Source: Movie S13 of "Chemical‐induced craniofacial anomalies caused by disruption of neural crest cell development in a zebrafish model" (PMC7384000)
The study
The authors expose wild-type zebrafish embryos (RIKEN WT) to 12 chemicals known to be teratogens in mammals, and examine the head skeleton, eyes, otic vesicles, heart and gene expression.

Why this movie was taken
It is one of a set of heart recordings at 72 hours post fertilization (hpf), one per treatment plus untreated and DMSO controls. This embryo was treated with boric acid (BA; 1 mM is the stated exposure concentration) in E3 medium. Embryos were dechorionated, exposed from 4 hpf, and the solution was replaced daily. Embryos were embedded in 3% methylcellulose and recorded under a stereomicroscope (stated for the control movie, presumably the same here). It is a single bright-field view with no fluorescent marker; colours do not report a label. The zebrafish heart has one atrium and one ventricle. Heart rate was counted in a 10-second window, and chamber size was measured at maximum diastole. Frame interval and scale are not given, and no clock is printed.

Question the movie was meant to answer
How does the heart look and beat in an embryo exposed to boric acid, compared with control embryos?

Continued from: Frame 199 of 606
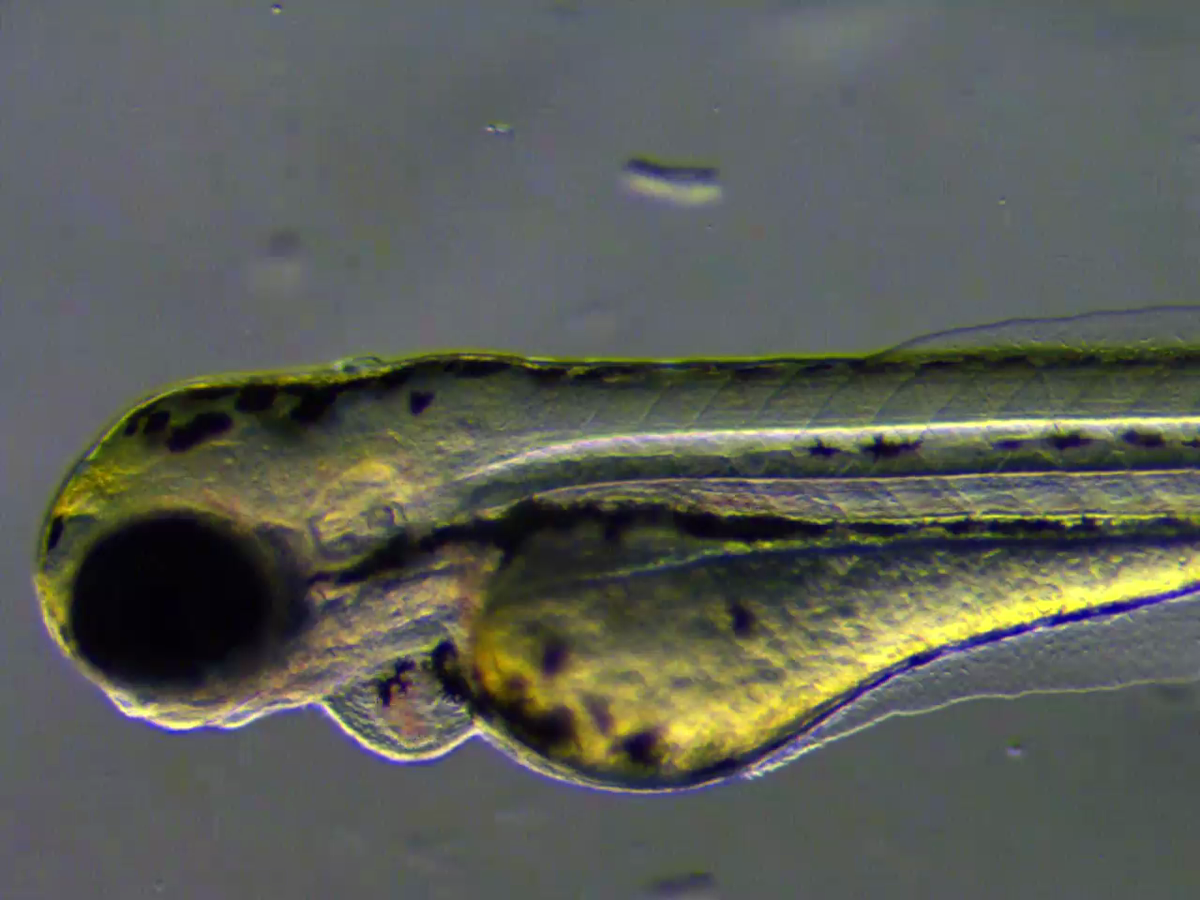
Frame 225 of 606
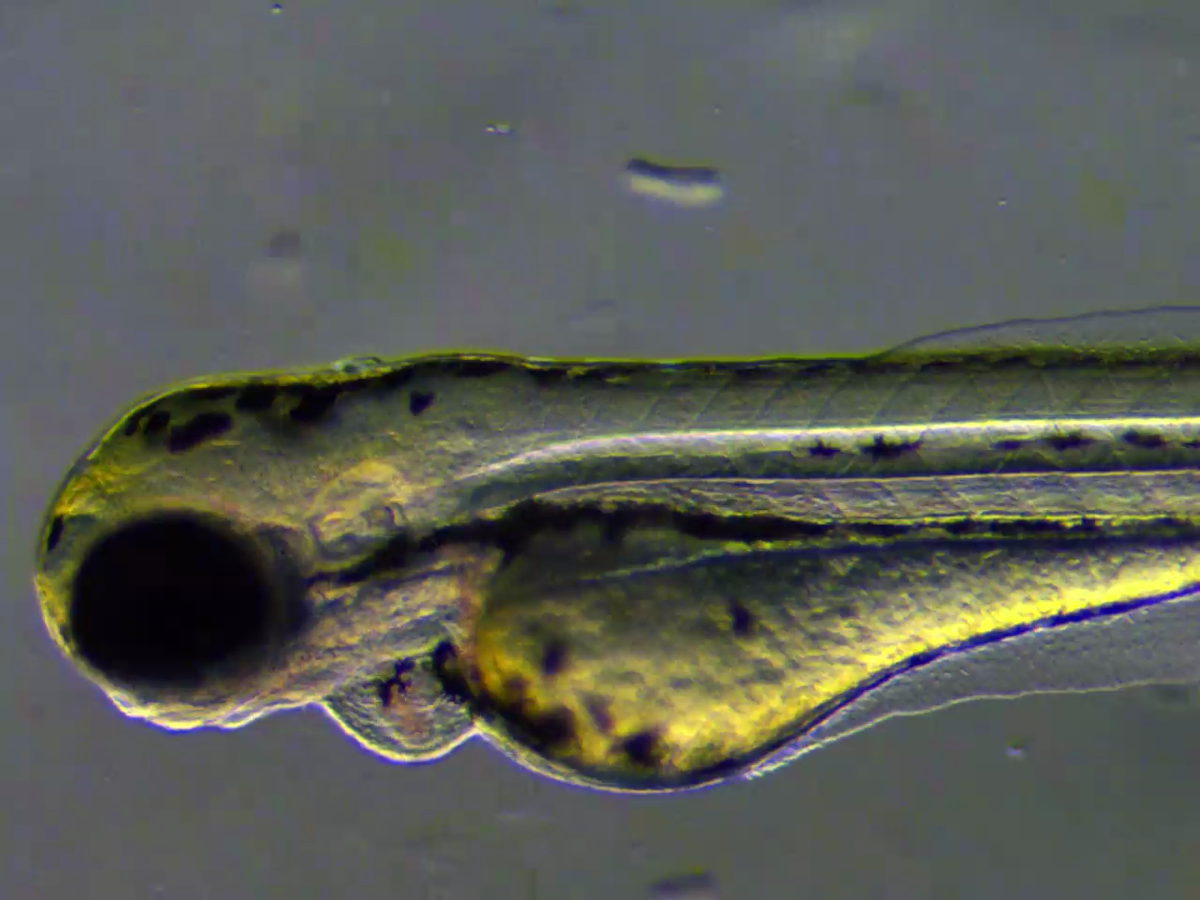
The heart completes another beat in the same order, so its pacemaker is still driving the chambers at a steady interval. Blood delivered at frame 199 reaches its fullest extent near the belly-side wall at frame 203, and that region has largely cleared by frame 208, probably after a brisk ventricular ejection. The atrium then probably refills, with blood collecting beside the melanophores from frame 212 to 221. By frame 225 a patch extends toward the belly side as the next ventricular load begins.

The starts of filling seen near frames 129, 154, 175, 199 and 225 average 24 frames apart, and their small differences are no larger than the gaps between the moments compared. That argues against progressive slowing or dropped beats in this stretch. The spacing would mean about 75 beats per minute at 30 frames per second, or 150 at 60. The untreated and DMSO control hearts take about 19 and 21 frames per beat, so if all were recorded at one frame rate this heart beats somewhat slower than either, although one embryo cannot assign that to boric acid.

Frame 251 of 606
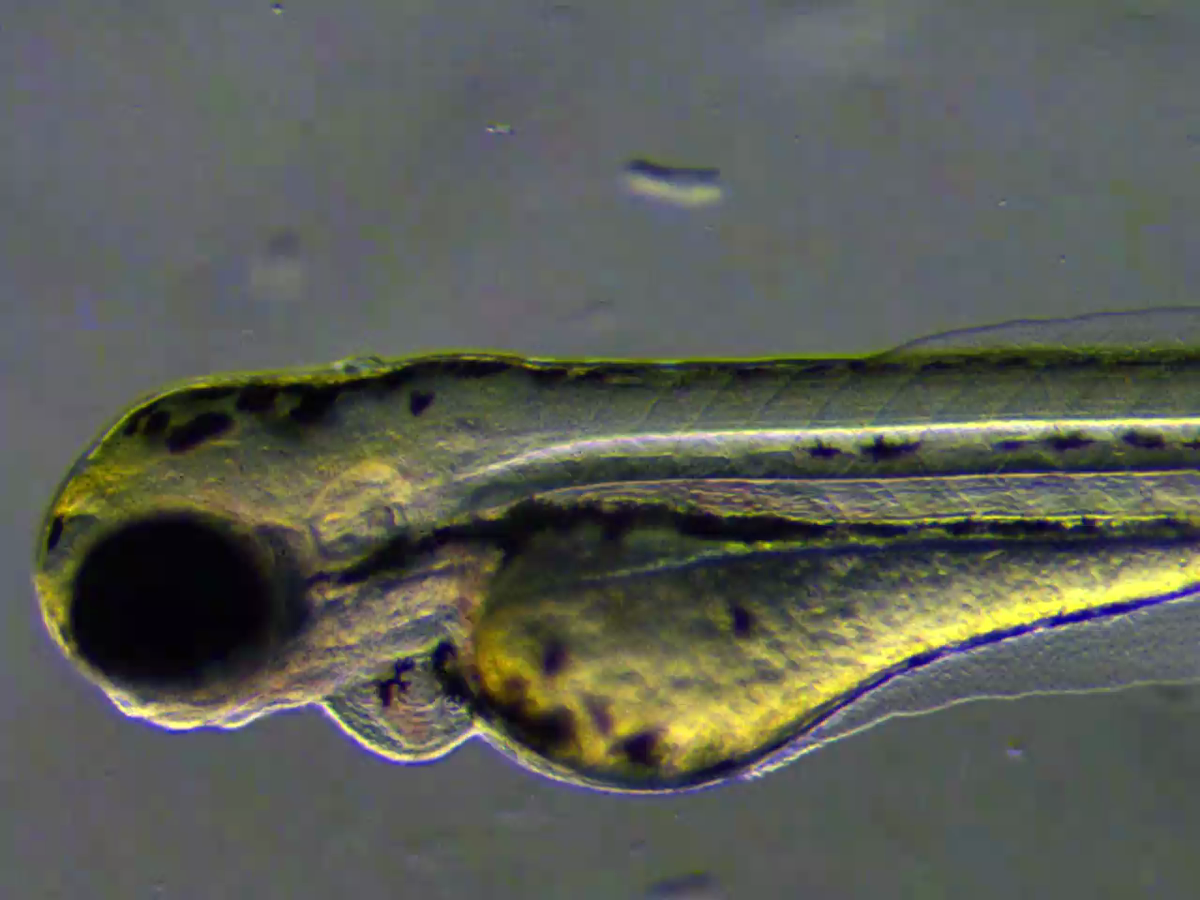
The heart completes another beat in the same sequence, so the pacemaker and conduction from atrium to ventricle remain coupled. The ventricular load that began at frame 225 is thinning at frame 229 and largely gone by frame 234, when the curved wall outlines stand out, probably because the ventricle has ejected it. Blood collects again beside the melanophores at frames 238 to 242, probably as the atrium refills, then reaches toward the belly-side wall by frame 247. At frame 251 the ventricle still holds most of this load, while a curved wall outline begins to show across its upper edge, which may be the start of the next ejection.

The new filling comes about 22 frames after the last, within the earlier spread, so the rhythm is neither slowing nor dropping beats. The pericardial bulge is unchanged.

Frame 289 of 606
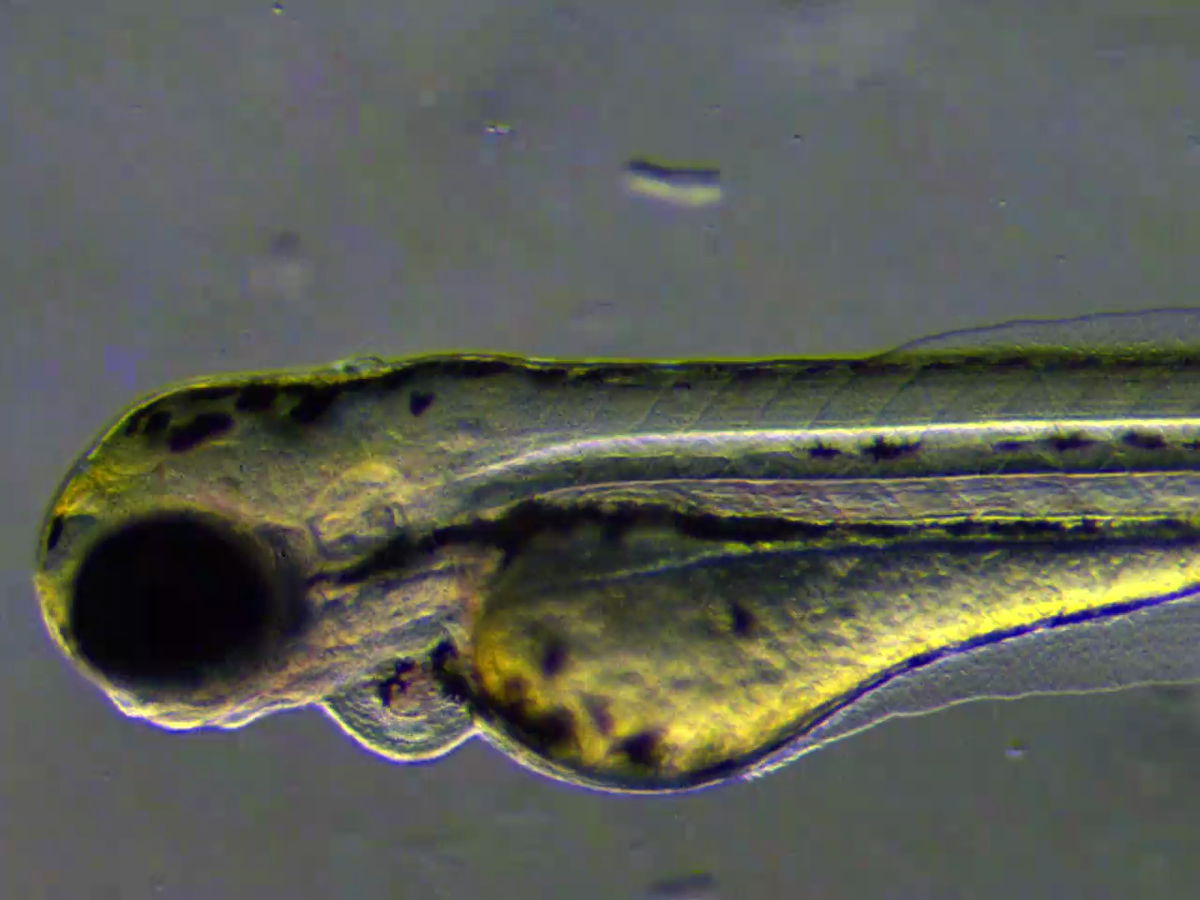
The heart ejects the load held at frame 251, delivers another on schedule, and ends the interval with its atrium probably refilling while the ventricle holds little visible blood. The first load thins at frame 253 and has gone by about frame 255, when blood already lies beside the melanophores. That atrial tint persists to about frame 268 and spreads toward the belly-side wall by frame 271, as expected when the atrium contracts. The load is strong at frame 273, thin at frame 275 and mostly gone by frames 277 to 280, so ejection again looks quick. A tint then returns beside the melanophores, and by frame 289 it forms a compact spot with clear curved wall outlines on its belly side. Those outlines partly surround the spot, so it could include blood left in a contracted ventricle, but its return after clearing favours atrial refilling.

The fillings from frame 129 to frame 271 now average just under 24 frames apart, so pacemaking stays steady during boric acid exposure. The pericardial outline and the head are unchanged.

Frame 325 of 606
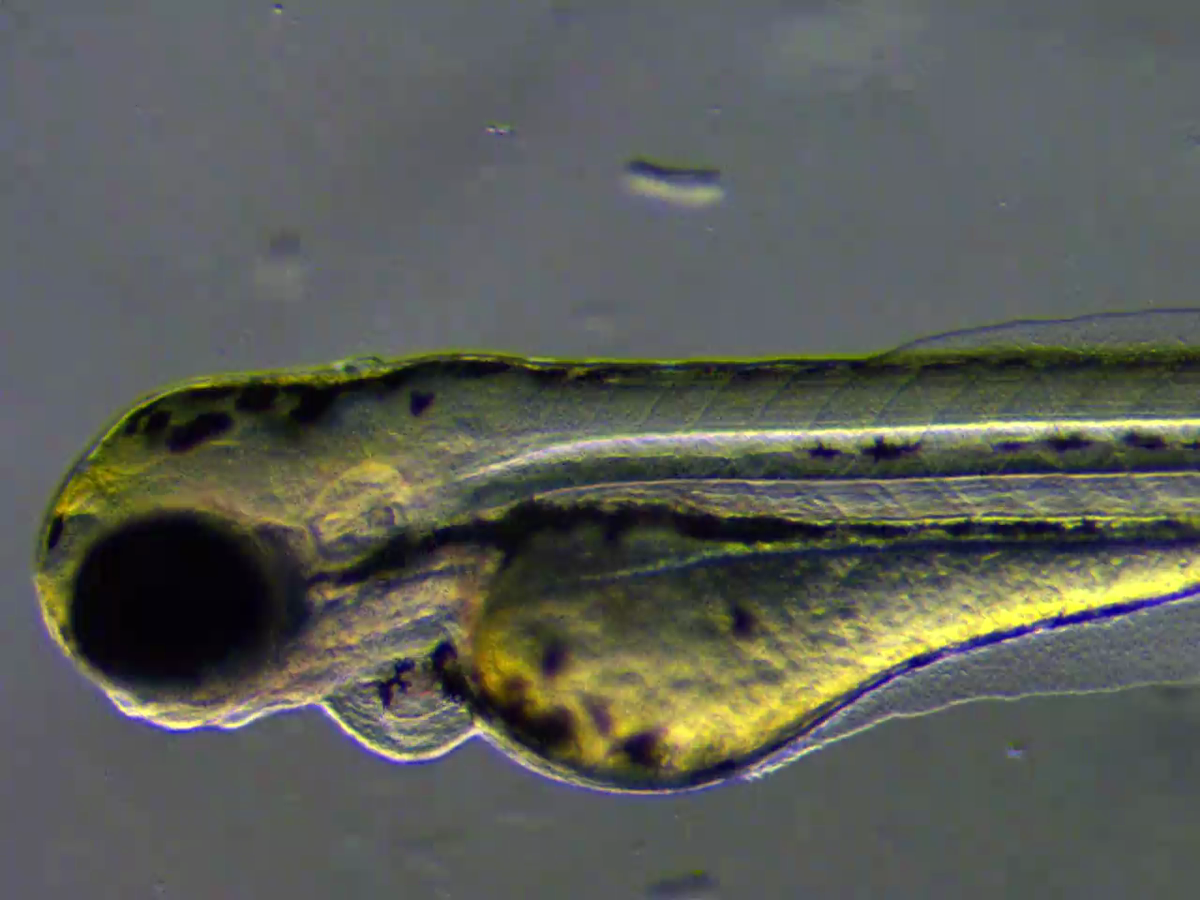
The heart completes two beats on schedule, and the ventricle has probably just ejected the second load. The compact spot of frame 289 gives way to blood on the belly side at frames 293 to 295, as expected when the atrium contracts. Part of that load is still there at frame 301, and by frame 303 it has gone while a tint is back beside the melanophores, probably as venous return refills the atrium. The atrial tint stays until frame 313, then blood moves abruptly toward the belly side by frame 315, is still there at frame 321, and has largely gone by frame 325, when the curved wall outlines stand clear. Atrial refilling therefore again takes longer than ventricular loading or ejection.

The two loads come about 22 to 24 frames apart and continue the rhythm of the load near frame 269, with no beat missed. The compact spot at frame 289 recurs one cycle later at frame 313, just before blood reaches the belly side, which strengthens its reading as atrial refilling over leftover ventricular blood. The pericardial outline is unchanged, so nothing here suggests that pumping is failing during boric acid exposure.

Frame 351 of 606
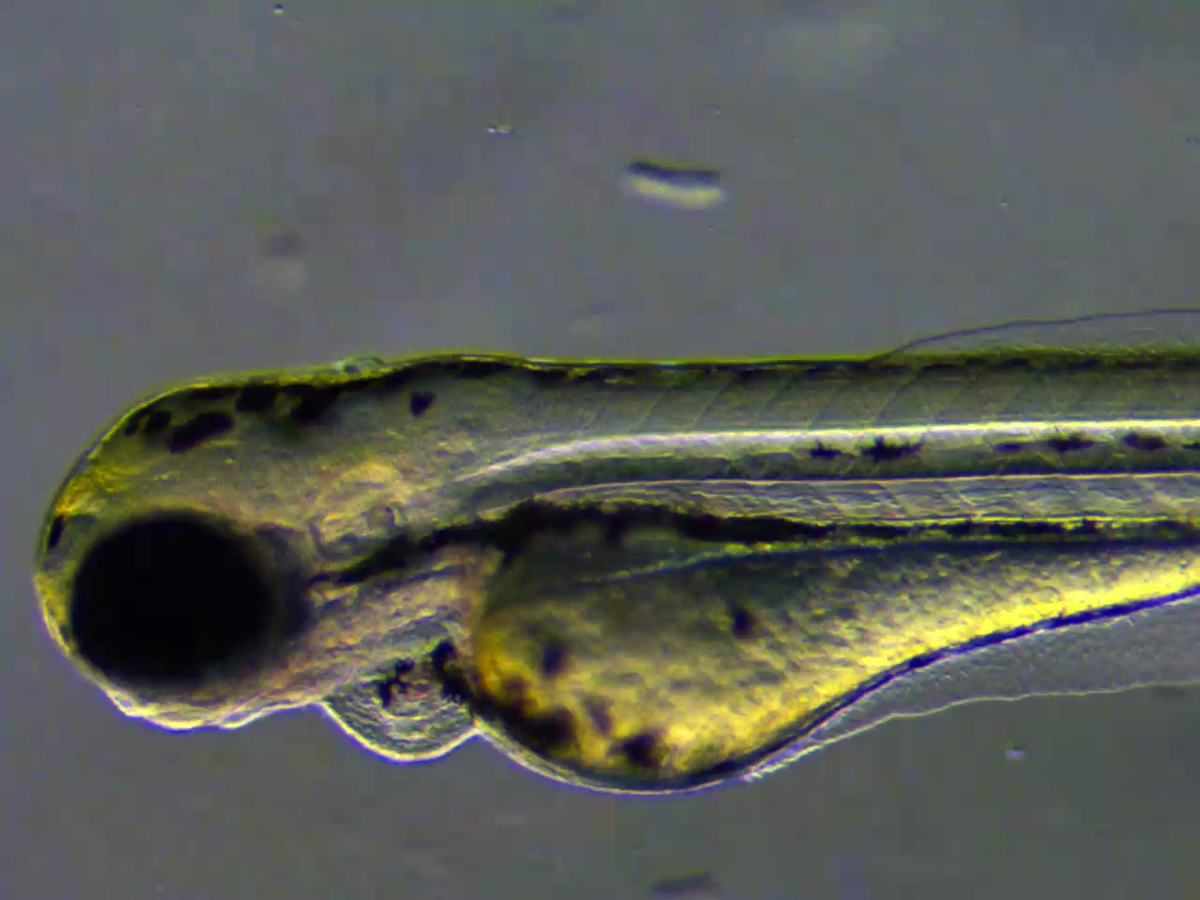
The heart completes another beat, and each atrial load is again followed by one ventricular emptying. Soon after the clear state at frame 325, blood appears beside the melanophores and stays there from frame 329 to 338, probably as venous return fills the atrium. It reaches the belly-side wall by frame 342, is still there at frame 347, and has mostly gone by frame 351, leaving the curved wall outlines and a faint tint near the melanophores.

The short hold before ejection fits a delay between the chambers. In other zebrafish embryos, slow conduction through the atrioventricular canal lets the atrium empty before the ventricle contracts. Its one-to-one pairing here argues against a block in which the ventricle skips beats, although the delay can't be measured at this sampling.

This filling follows the last by about 23 frames, so boric acid has not made the rhythm visibly irregular. The pericardial bulge is unchanged, and the actual rate remains unknown.

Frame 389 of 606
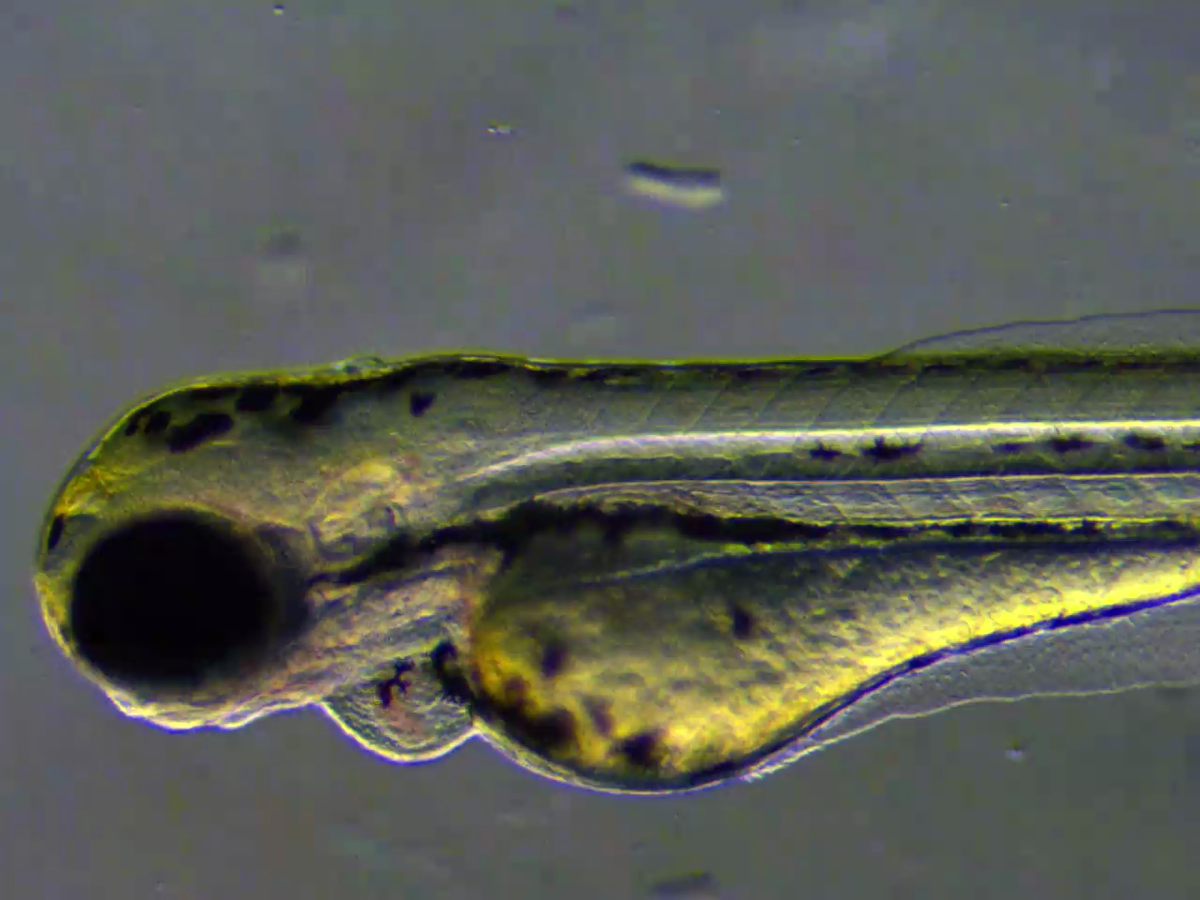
The heart completes another beat and ends in ventricular filling, with the atrium probably having just pushed its blood through the atrioventricular canal. From the clear state at frame 351 a tint stays beside the melanophores to about frame 361, probably as the atrium refills. A load reaches the belly-side wall by frames 365 to 368 and has mostly gone by frames 371 to 374, probably ejected by the ventricle. The atrial tint then builds again, and by frames 386 to 389 blood once more reaches the belly side and overlies the curved wall outlines.

Eleven cycles from frame 129 average just under 24 frames each with none missed, so the pacemaker shows no sign of tiring. In mammals, boric acid is best known for altering axial skeletal patterning, possibly by inhibiting histone deacetylases. Sustained pumping here shows that it does not abolish cardiac function, but cannot exclude a changed rate or chamber size.

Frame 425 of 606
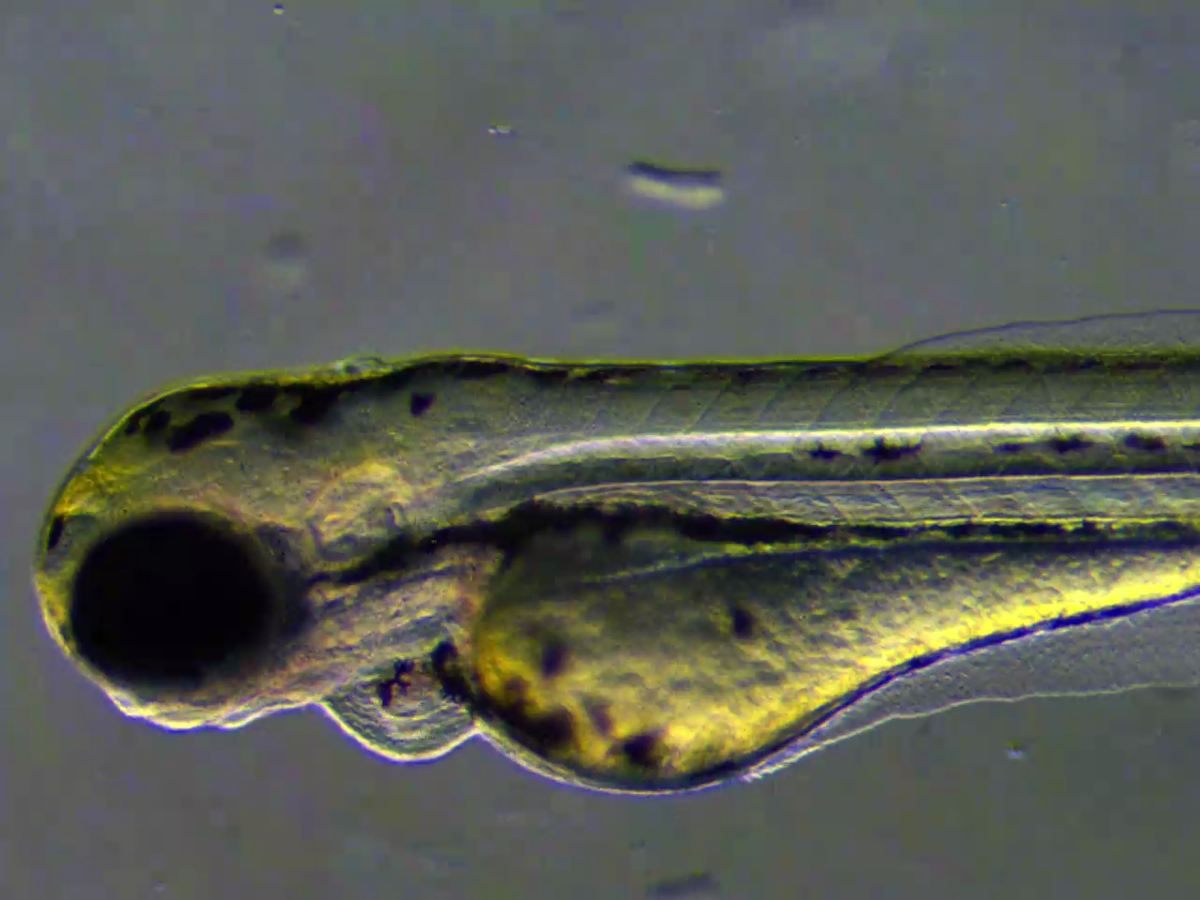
The heart completes another beat and ends between ejection and the next ventricular load, with the atrium probably refilling. After the full state at frame 389, the ventricle thins by about frame 395 and is clear by frames 401 to 404, when a tint already lies beside the melanophores, probably venous blood in the atrium. That tint persists to about frame 409, and blood extends toward the belly-side wall around frames 411 to 417. It has largely gone by frame 422, and at frame 425 nested wall outlines surround only a compact reddish spot. This spot resembles the one at frame 289, but so soon after emptying it could be early atrial blood or a remnant in the contracted ventricle.

The new filling falls about one cycle of 24 frames after frame 389, so pacing remains steady during boric acid exposure. The melanophores keep their shape and place while blood comes and goes, so they probably lie in the overlying skin or pericardial wall rather than on beating myocardium. The pericardial outline is unchanged.

